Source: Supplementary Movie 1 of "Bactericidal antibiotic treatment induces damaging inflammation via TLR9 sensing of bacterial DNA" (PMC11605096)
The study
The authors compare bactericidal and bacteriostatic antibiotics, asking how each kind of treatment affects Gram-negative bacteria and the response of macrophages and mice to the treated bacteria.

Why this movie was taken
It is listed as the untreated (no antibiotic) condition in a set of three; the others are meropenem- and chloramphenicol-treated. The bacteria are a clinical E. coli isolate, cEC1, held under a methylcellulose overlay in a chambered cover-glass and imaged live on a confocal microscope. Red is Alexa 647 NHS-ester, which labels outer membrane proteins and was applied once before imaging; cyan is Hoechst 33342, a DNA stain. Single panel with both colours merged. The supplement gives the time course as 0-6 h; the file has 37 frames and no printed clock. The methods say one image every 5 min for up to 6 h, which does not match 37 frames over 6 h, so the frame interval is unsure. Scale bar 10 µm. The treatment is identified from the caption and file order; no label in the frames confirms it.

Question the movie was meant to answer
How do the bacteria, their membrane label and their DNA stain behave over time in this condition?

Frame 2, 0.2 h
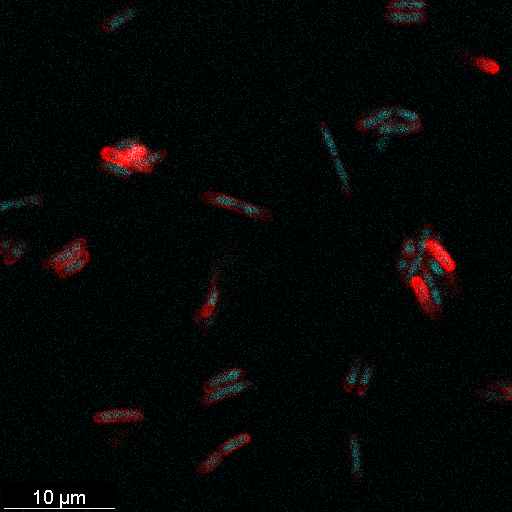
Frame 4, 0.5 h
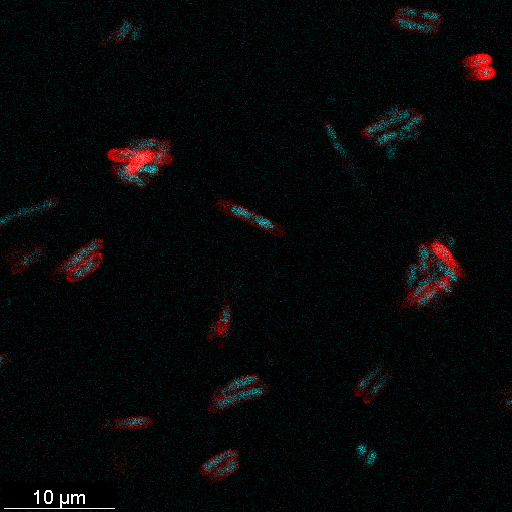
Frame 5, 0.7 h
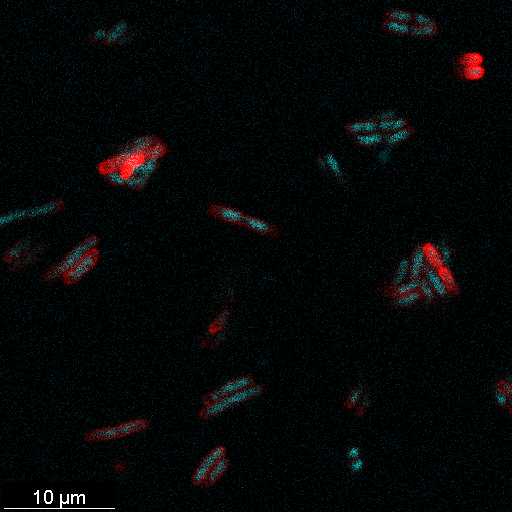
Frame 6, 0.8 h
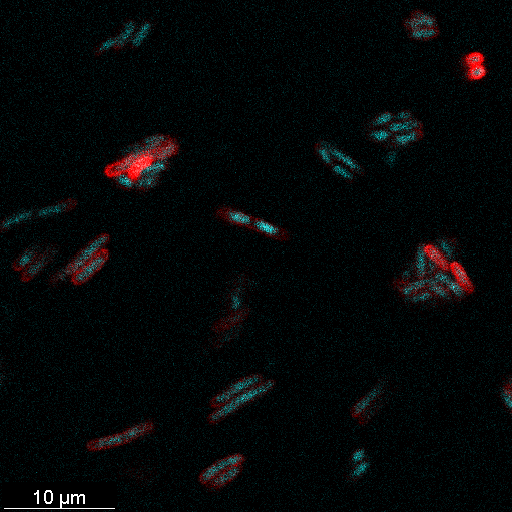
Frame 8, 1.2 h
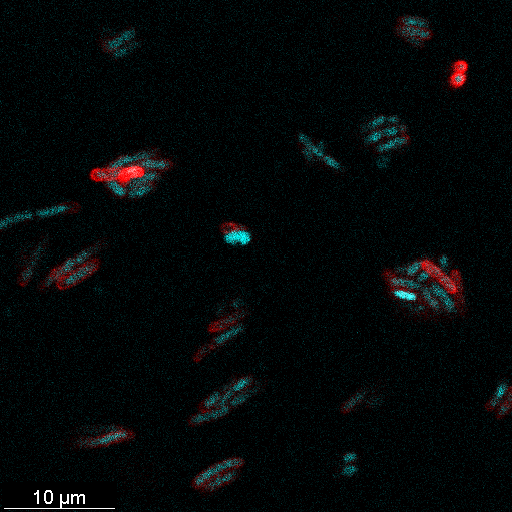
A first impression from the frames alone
An untreated predivisional cell stalls, fills with Hoechst, then collapses within one interval. Frames: the rod stays about 7 µm long from 0.3 h with two separated nucleoids. Its Hoechst signal rises gradually to 1.0 h while a labelled rim still surrounds it. By 1.2 h it is a compact, intensely stained mass with outer membrane label along one side only, and about half its visible label is gone. The order is growth arrest, dye entry, then shape loss. Established: turgor can push the protoplast through a wall defect, and the division site is a known weak point. Inference: a failure during septation let the protoplast bulge out, with no antibiotic present. The slow dye gain before collapse may be an early warning of envelope failure. Snapping or folding of sisters at the septum, with one half out of focus, remains possible.

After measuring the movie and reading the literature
One untreated bacterium bursts sideways from its envelope
In the no-antibiotic control, one E. coli cell that had stopped lengthening took up extra DNA dye, then within one frame became a compact DNA mass beside its labelled outer envelope, and over hours the DNA faded and left a bent, almost empty shell.

This is one cell, in one movie, and the tests that would settle it (z-stack, inner membrane marker, unstained and low-light controls) cannot be run on these files. Within that limit the event is real.

The rod, with two nucleoids, stays at 7.6-7.8 µm from frame 2 to frame 6. Its Hoechst peak rises from 73 to 175 by frame 7. It outshines every other object only at frames 6 and 7; earlier, another was as bright or brighter. Its red rim is complete at frame 7. One frame later it is a 3.3 µm object, with red along only 35% of the edge of the DNA mass, all on one side.

The later frames add most. Hoechst falls from 54k to 3k units, while the red object lengthens to a bent shell of about 4.1 µm and regains about 78% of its original label. The last DNA spot lies beside the middle half of the shell in 11 of 11 frames, though usually off centre. Bleaching is unlikely, as Hoechst elsewhere did not fall.

I read this as one-sided rupture with the cell body coming out. Intact sisters would each have kept a rim. Two measurements go the other way: the final shell is only about half the first length, and the label never fully returns. So one half of the cell leaving the plane is not excluded. A septal gap is inferred from the late spot alone; no clear constriction came first.

Meropenem gives DNA bodies beside red caps, at least 2 in one crop, but they enlarge where this one shrinks. Chloramphenicol gave none in 16 frames viewed.

Dye gain as an early warning fails: by eye, at least four other rods brightened without this collapse. The cause is untested. Hoechst at 50 µg/ml with repeated imaging makes light or dye stress plausible, since blue-light imaging can kill E. coli. A wall fault or prophage lysis remains open.

The paper's text does not mention the event; Fig. S8A appears to show the cell at 2 h and its remnant at 4 h without comment. The nearest work I opened describes E. coli bulging and lysing under cephalexin; rounding without added drug is known in Pseudomonas. What is left as new is one untreated E. coli shell followed for about five hours. It does not challenge the low pooled DNA release without drug.

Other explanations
(1) Sisters snap or fold, one half leaving the plane, about 12%. For: length and red both fall to about half in one interval; the final shell is about half the original length; red falls again only to partial recovery (78%). Against: intact sisters would keep a rim, but red is missing from 65% of the perimeter at frame 8; the DNA later vanishes while the shell stays bright. A single dying half is not excluded.
(2) Tilt or focus change, about 6%. For: single plane, and the top-right pair does tilt upright. Against: those upright cells keep complete red rings.
(3) Unlabelled daughter beside a labelled one, about 4%. For: label is diluted by growth. Against: one rim encloses both nucleoids at frame 7.
(4) Other, about 3%.
Causes of a real rupture, none tested: imaging or dye stress; spontaneous wall fault; prophage or colicin lysis (PMC4834629 shows untreated rounding, 33 of 156 dividing, but 86% of bodies last under a minute; this one lasted hours). Antibiotic carry-over is unlikely: neighbours stay rods and Fig. S8A shows this field as 'No Drug'.

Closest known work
Nearest: PMC8372035 (passages opened), E. coli bulging through a wall defect and lysing under cephalexin. Same: local bulge, then lysis. Differs: drug-induced, phase contrast.
PMC4834629 (passages opened): P. aeruginosa rods without added drug turn round and burst, endolysin-dependent. Differs: species, mostly seconds-long survival.
PMC7193368 (passages opened): 445 nm imaging arrests or kills most E. coli; supports light stress as possible, different wavelength and set-up.
PMC7991099 (passages opened): outer membrane and cytoplasm part in shape during wall-inhibitor treatment.
Left as new: one untreated E. coli cell with the outer membrane shell followed for about 5 h after collapse. PMC13729221 and PMC9166362: abstracts only.

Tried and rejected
Looked for a second untreated case in the right and left clusters, lower cells and top-right pair: none clear; some bright cells vanish or leave the plane and cannot be judged. 'Half the label lost' rejected as permanent loss, since red rises again. Dye gain as a warning rejected on at least 4 bright rods without this collapse. Whole-field area as proof of growth arrest rejected. I dropped my earlier comparison with two other rods near 6.5 and 7.4 µm, as I did not follow their lineages. Searches for untreated midcell extrusion gave no direct match (titles and abstracts only).

